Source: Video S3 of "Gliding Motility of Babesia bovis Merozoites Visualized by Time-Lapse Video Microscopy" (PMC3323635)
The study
The authors film Babesia bovis, a single-celled parasite that lives inside cattle red blood cells, in culture. They use time-lapse confocal microscopy, antibody staining and actin drugs to study how its merozoites (the stage that infects red cells) behave and interact with host cells.

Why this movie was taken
It follows parasites and red cells together over time, with no drug treatment described. The parasites are a cloned Texas-strain line expressing GFP (green). Bovine red cell membranes are labelled with the dye PKH26 (red); staining looks uneven between cells, and the paper does not say for this movie which cells were stained. Fluorescence is overlaid on the transmitted-light image. Cultured cells were placed on a glass slide at room temperature. One panel, 96 frames, recorded at roughly one frame per second (0.8-1.5 for the study); exact interval not given. Playback is 15.4 times real time. Scale bar 10 µm; the cut-off "11/26" label beside it is not explained.

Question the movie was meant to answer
What do the green parasites do over time, and how do they and the red cells interact?

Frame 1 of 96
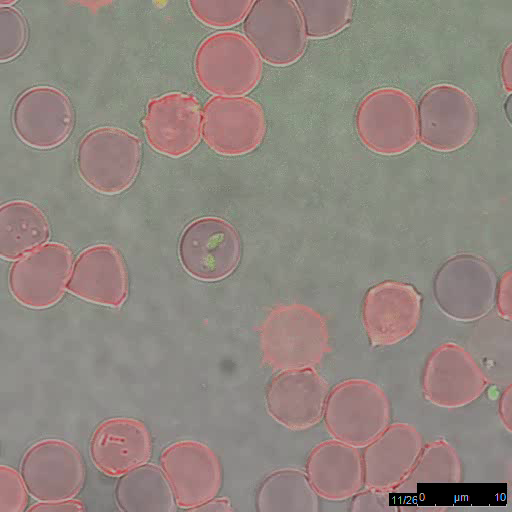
Babesia bovis lives by cycling between bovine red cells. A merozoite invades, and in Babesia generally it soon sheds the vacuole around it, divides by binary fission into a pair in the host cytoplasm, then breaks out to find another cell. Red cells cannot engulf anything, so entry depends on the parasite: apical secretion and an actin-myosin motor are thought to drive gliding and invasion. Here GFP reports the parasites and PKH26 the red cell membrane, so the movie can show whether merozoites move inside their host, leave it, and deform or enter new cells.

At the start, one isolated, round red cell holds two separate GFP-positive merozoites, each elongated and only a few micrometres long. They are probably daughters of one division, although a double infection would look the same. Their host's membrane is smooth and unbroken, so egress has not begun. A rounder GFP-positive body lies outside, beside the drawn-out tip of a teardrop-shaped red cell and near a pale disc that may be the ghost of a lysed host; whether it is attached or alive cannot yet be judged. Most neighbours show no GFP and are potential targets, but several are spiky or pointed, probably from slide or culture stress rather than parasites.

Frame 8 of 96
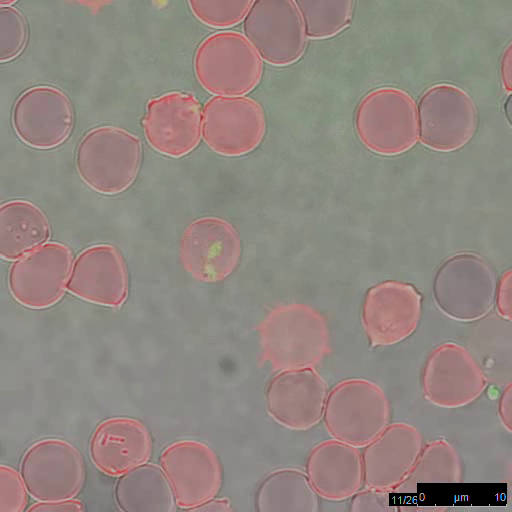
The infected red cell has just lysed, which is probably the start of merozoite egress. It kept a sharp, refractile edge through frame 7, then within a single frame, roughly a second, it lost that contrast and became a pale PKH26-stained disc of about the same size. The neighbours stay sharp, so a focus change is unlikely. Refractive contrast comes largely from packed haemoglobin, so the cell has probably been permeabilised and emptied, leaving a membrane ghost.

Before this the two merozoites only shifted slightly in place; as the host failed, both moved toward one side, and one now lies against the membrane. Outflow through a breach could have carried them, or they may be pushing themselves. Related parasites permeabilise hosts with secreted perforin-like proteins and proteases; that is a guess here, and light damage remains possible. Neither parasite is outside yet. The large spiky cell nearby also lacks a refractile edge, so it may already be a ghost.

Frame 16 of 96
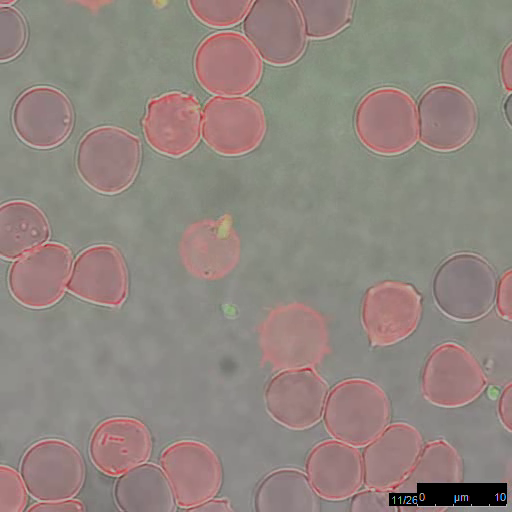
The two merozoites are leaving their lysed host by separate routes, so egress is under way. One was still inside at frame 9, straddled the membrane at frame 11 and was free by frame 12, a crossing of about two or three seconds. The other moved to the opposite side and has pushed its front end past the rim, where it has lingered since about frame 13. Opposite exits weaken the idea that outflow through one breach carried both; self-propulsion, probably actin-myosin driven, fits better, although early outflow could still have helped.

The ghost stays round, so the parasites seem to pierce it locally rather than burst it. The emerging merozoite's signal still overlaps PKH26, so host membrane may be stretched over it. The free merozoite has turned and shifted a few micrometres from the ghost while neighbouring cells stayed still; this could be active searching or passive drift. It has not yet touched a new red cell.

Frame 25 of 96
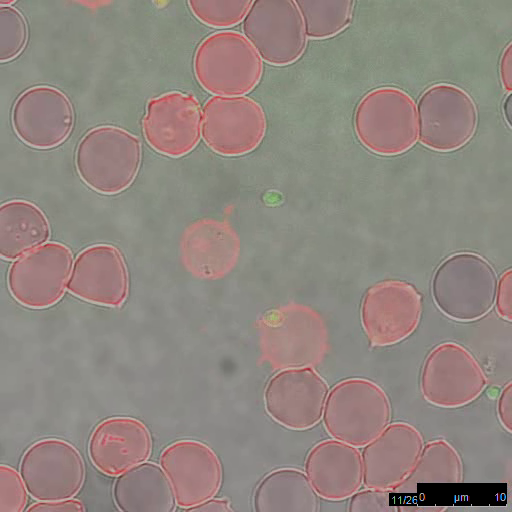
Both merozoites are now free, and one has reached a neighbouring cell. The second cleared its host within about three seconds, by frame 19, leaving a narrow PKH26-stained stalk at its exit point. This supports the earlier guess that it stretched membrane as it pushed out; the pulled membrane probably then pinched or tore away, since the free parasite shows little PKH26. The ghost remains round, so exit needed no general collapse.

The first merozoite meets the pale, spiky cell around frames 21-22 and lies within its outline by frame 25. It could be entering or gliding over or under it; overlapping PKH26 cannot decide. If that cell is a ghost, as suspected, entry would probably be a dead end.

Both parasites advance steadily at about 0.6 µm per second, roughly along their long axes, consistent with actin-myosin gliding. However, they travel in nearly the same direction, so slow flow past the settled red cells could contribute.

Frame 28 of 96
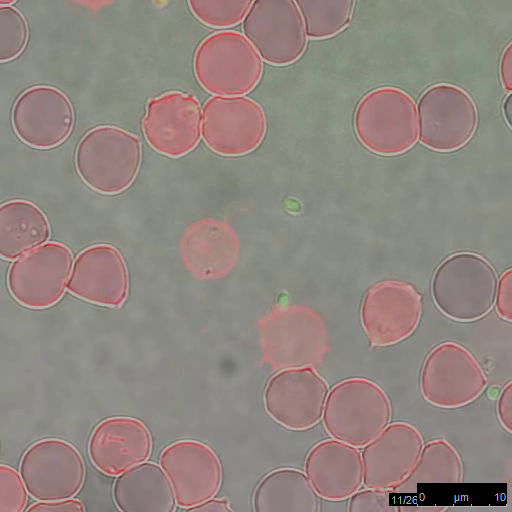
The first merozoite is leaving the pale, spiky cell instead of settling in it, so this contact did not become a lasting invasion. It moves back toward the cell's margin through frames 26-27, and by frame 28 most of its body projects beyond the rim, with only one end still overlapping. Its PKH26 overlap falls away as it emerges, and the cell's outline barely changes. It may have glided across the surface or passed through a leaky ghost; the frames cannot separate these.

The sibling keeps moving through open medium at a similar pace, gradually turning, while the GFP-positive body beside the teardrop cell stays put. With the two merozoites now on clearly different headings, shared flow becomes a poor explanation and self-propulsion a better one.

At the emptied host, the membrane stalk loses its blunt tip at frame 28, and a faint PKH26 strand points toward the sibling. The earlier pinch-off may therefore have been incomplete, with a thin tether still trailing, though one frame is weak evidence.

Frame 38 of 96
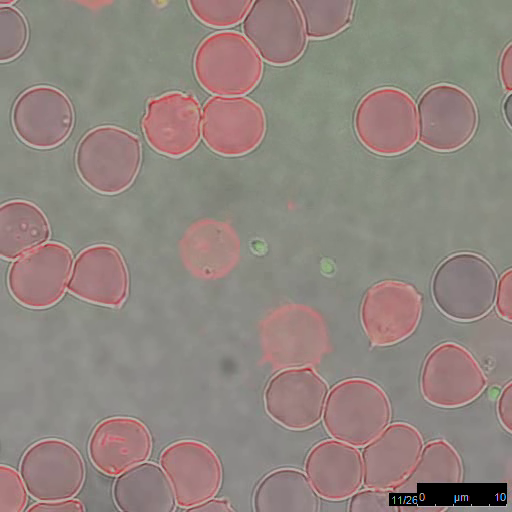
The first merozoite breaks contact with the pale, spiky cell and glides back toward its own emptied host, while its sibling curves toward an intact but misshapen red cell. With nearly opposite headings by frame 38, shared flow is largely ruled out, leaving self-propulsion as the best explanation, presumably actin-myosin gliding against the glass.

The first merozoite moves slowly through frames 28-31, then roughly twice as fast once free. As it leaves, the spiky cell's membrane is drawn up into a peak behind it, then flattens by frame 38. The two were therefore probably physically attached, and the stretched membrane acted as a brake, though this still cannot show whether the parasite had been inside.

The sibling sheds PKH26-stained material that trails it at frame 30, then stays behind as a compact, stationary spot. This supports a lingering host-membrane tether, which probably tore and rounded into a vesicle, so my earlier "pinched away" was premature. Neither merozoite has invaded yet.

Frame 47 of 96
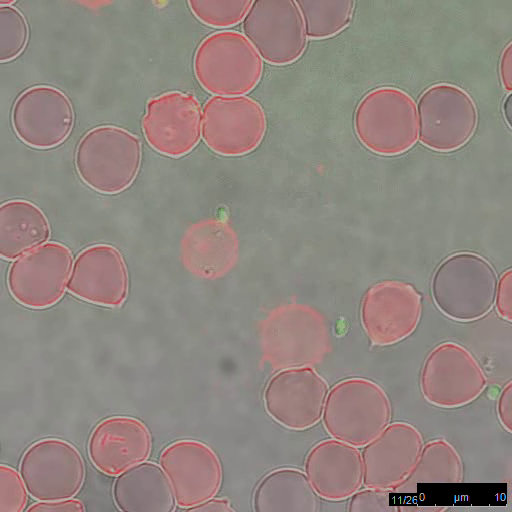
The first merozoite has returned to its own emptied host, crossed its margin and is already coming out again, so this contact has not become a stable invasion either. It touches the ghost at frame 41, overlaps it almost fully by frame 43, then moves along the inner edge and projects beyond the rim by frame 47, close to the membrane stub left by the sibling's exit, with PKH26 overlapping its rear. It may have slipped through the leaky membrane, perhaps by that older opening, or glided over it; the round, motionless ghost fits both. Ghosts probably still offer surface the parasite can grip, even without cytoplasm that could sustain growth.

The sibling approaches the misshapen red cell without visible contact, then curves away between it and the spiky cell at roughly 0.8 µm per second. Being close to an intact cell is therefore not enough to trigger invasion. The shed PKH26 spot stayed still until frame 41, but now drifts off at over 1 µm per second, at a wide angle to the sibling's path. It is probably a free vesicle carried by local fluid, and its different path further argues that the sibling propels itself.

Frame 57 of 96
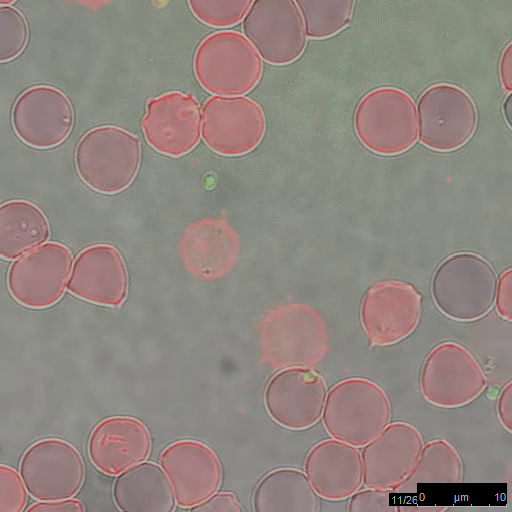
The sibling merozoite appears to have begun invading an intact red cell. It touches the pale, spiky cell by frame 49 and follows its rim, presumably by surface gliding, to a corner of the refractile cell adjoining it. At frame 54 that cell's membrane folds in sharply, and by frame 56 the parasite's centre lies about 0.8 µm inside the outline. In the same step the host, angular until frame 53, becomes smooth and round even on its far side. Membrane drawn into the pocket may have taken up slack, or contact may have changed the cortex. The host stays refractile, so it has not lysed.

The parasite slows from about 1 µm per second on the spiky cell to 0.6-0.7 as the fold forms and roughly half that afterwards, as expected if a gliding motor is pulling against the host cortex. PKH26 around it rises, consistent with host membrane lining the fold, though some dye could come from the spiky cell. In related parasites, apical secretion builds a tight junction for this pull; that is inferred here. A deep pocket still open to the medium would look similar, so sealing is unproven.

The first merozoite moves away from its old ghost, drawing out a PKH26-stained stalk at the sibling's old exit stub. This suggests real adhesion, not mere overlap, and perhaps a shared opening.

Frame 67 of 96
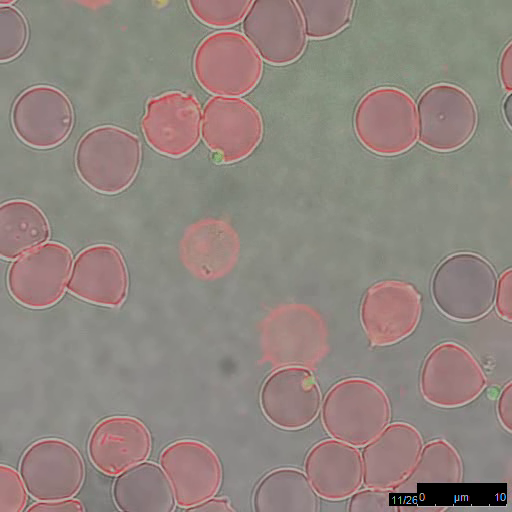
The first merozoite has now engaged an intact red cell, the smooth one beside the crenated cell. It crosses open medium at roughly 0.5 µm per second, slows to about half that near the target, and makes contact around frames 64-65. Between frames 66 and 67 the host's near edge bulges about 0.7 µm past its former margin and cups the parasite in a notch. Such fast deformation suggests firm attachment, with the parasite probably pulling and rotating against a pliable membrane cortex; in *Plasmodium*, similar buckling precedes entry. The parasite is still at the rim, so invasion has only begun.

The sibling goes no deeper, staying about 0.7 µm inside its host's rim and shifting mostly along it. Its infolding took about two seconds, as fast as egress, and a near standstill followed; invading *B. divergens* also stop moving once inside their host (PMC6148197). The host stays refractile as it moves about half a micrometre and peels partly off a neighbouring red cell. PKH26 remains raised around the parasite, most clearly at its inward end, as expected if host membrane lines an invagination. A notch persists at the entry site, so the pocket may not yet have sealed.

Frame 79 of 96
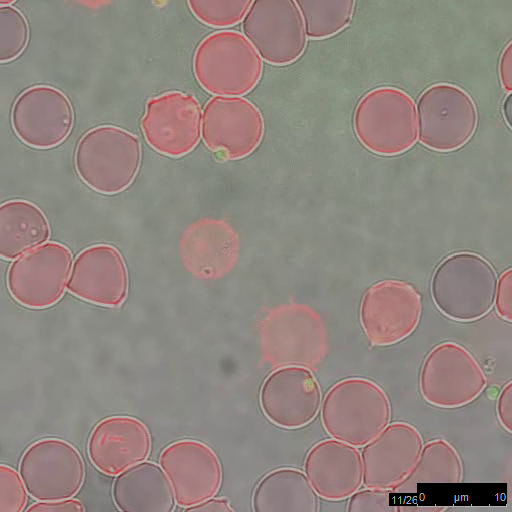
Both merozoites have shifted from rapid deformation of their hosts to a slower phase, and neither red cell has lysed. The first merozoite stays lodged at the rim of its smooth host, moving less than half a micrometre. The membrane bulge beside it falls from about 0.7 to 0.4 µm by frame 69, then persists, so the host cortex is still under load. A pale refractile margin comes to surround much of the parasite, and PKH26 around it rises to a peak near frame 77, consistent with host membrane cupping it. Its centre lies close to the rim, so it is about half embedded at most: firm attachment or early entry. In *Plasmodium*, strong buckling often gives way to a quieter pause as the junction forms; a similar step is possible here, as is a stalled attempt.

The sibling keeps its depth inside its host, but PKH26 around it climbs steadily, although the parasite is hardly moving. Host membrane is probably gathering or closing around it. The entry-site rim looks less indented, as if the pocket is narrowing, though sealing remains unproven.

In the first emptied host, small granules shift about within the unmoving outline, consistent with a fluid, haemoglobin-depleted interior. The GFP-positive body beside the teardrop cell stays put, showing no gliding.

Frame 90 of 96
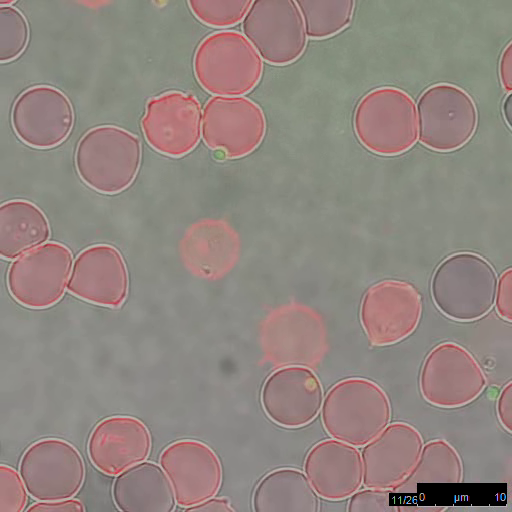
The two invasion attempts are diverging: the sibling's host is closing over it, while the first merozoite has stalled at the surface. The sibling's red cell has been nearly circular since the membrane folded in, and by frame 90 a nearly continuous refractile rim also runs outside the parasite, which has become compact and round and shifts only slightly. The notch has probably closed and relaxed as the pull ended, which favours internalisation, although a view from above cannot prove that the pocket has sealed or exclude a parasite lying over the cell.

PKH26 around the sibling climbs further and levels off at about frame 84, far above its host's interior, while GFP stays nearly steady. Because this rise happens long after it left the spiky cell, dye carried over is a weak explanation; host membrane lining a new vacuole fits better. In invading *B. divergens*, the vacuole likewise appears as a PKH26-stained layer around a rounded, immobile parasite (PMC6148197).

The first merozoite gains no depth in about ten seconds, and its PKH26 overlap falls from its earlier peak. The bulge beside it lasts until about frame 88, then begins to flatten without lysis. Attachment persists, but active pulling has probably stopped; a slow junction-forming pause remains possible.

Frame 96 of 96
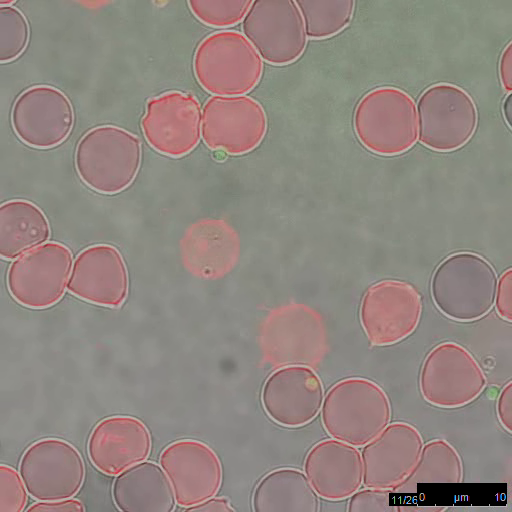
The first merozoite still holds its red cell without entering. It stays in place and compact while the host's margin beside it draws back by less than half a micrometre and the cell becomes rounder, leaving the parasite slightly more exposed. The membrane is probably relaxing elastically with no pull against it, so a stalled attempt now looks likelier than slow entry, although the adhesion holds.

The sibling keeps its place just inside the rim of its intact host, turning or shifting only minimally. That fits completed or nearly completed internalisation, with sealing unproven. Granules still jiggle inside the first ghost, probably by Brownian motion in its thin contents.

Over the whole movie, two merozoites left one lysed host by separate exits, glided between cells, passed over or through ghosts, and deformed two intact red cells. One probably invaded; neither new host lysed. Haemoglobin-filled cells were where both stopped, but two parasites cannot establish a preference.

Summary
*Babesia bovis* merozoites spread by escaping one red cell and using their own motility to reach another. At roughly one frame per second, the infected cell lost its refractile contrast at about 8 s, probably as haemoglobin leaked out. The two merozoites left through separate sites by about 12 and 19 s, while the ghost stayed round.

They then travelled at about 0.5-1 µm/s on diverging paths, which fits gliding, presumably actin-myosin driven. The first overlapped a pale, spiky cell (about 21-28 s), went back to its old ghost (41-47 s), then attached to a smooth, intact red cell from about 64 s. That cell bulged about 0.7 µm at 67 s, partly held the bulge until about 88 s, then relaxed, leaving the merozoite attached and mostly outside at the end.

The sibling followed the spiky cell's rim from about 49 s and folded in the membrane of the adjoining intact cell at 54 s. Within about two seconds it lay some 0.8 µm inside that cell's outline and then went no deeper. The host turned from angular to round as the fold formed, and a nearly continuous rim closed outside the parasite by about 90 s. Neither new host lysed.

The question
The movie answers the question partly. It clearly shows merozoites leaving a lysed host (frames 8-19), moving independently between cells (25-47), and attaching to and deforming intact red cells (54-67). The red cells respond by buckling, then relaxing.

Invasion is less certain. The sibling probably entered: it stays inside the outline, gathers PKH26 and has a nearly continuous rim outside it in frames 90-96. A flat view cannot show whether the pocket sealed. The first merozoite became half embedded at most, then was left more exposed as its host relaxed. In *B. divergens*, many merozoites that bind and deform red cells also fail to enter (PMC6148197). Gliding is inferred from the paths; no motor was tested here. The movie also cannot show whether parasites passed through or over the ghosts. Two parasites cannot establish a typical sequence or host preference.

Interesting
1. *Contacts with pale cells did not last.* The first merozoite left both the spiky cell and its old ghost, where it came out at the sibling's old exit stub, and stopped at a haemoglobin-filled cell. Parasites may sense membrane tension or host integrity, or pale cells may simply offer too little resistance. Confidence is low. Offer equal numbers of resealed ghosts and intact cells, and score dwell time and entry.

2. *PKH26 tracked the two outcomes.* Around the sibling it rose as the membrane folded (54-56 s), then climbed again from about 67 to 84 s while the parasite was nearly still, and stayed high. Around the first merozoite it rose to a peak near 77 s and fell as the parasite was left outside. Host membrane lining a forming vacuole is the likeliest source, as reported in *B. divergens* (PMC6148197). Pickup from the spiky cell may add to it, but explains the late rise poorly. The rises are fairly certain, their source is not. Mix differently dyed red cells and image in three dimensions.

3. *Host emptying preceded exit.* Contrast was lost about four seconds before the first parasite was free, and the ghost stayed round, suggesting permeabilisation followed by local piercing. *B. divergens* treated with an actin inhibitor can still permeabilise its host but does not escape (PMC12872469), so the two steps are separable there. The order is clear in this one cell; light damage could have triggered it. Vary light dose, add a permeability dye, and inhibit actin.

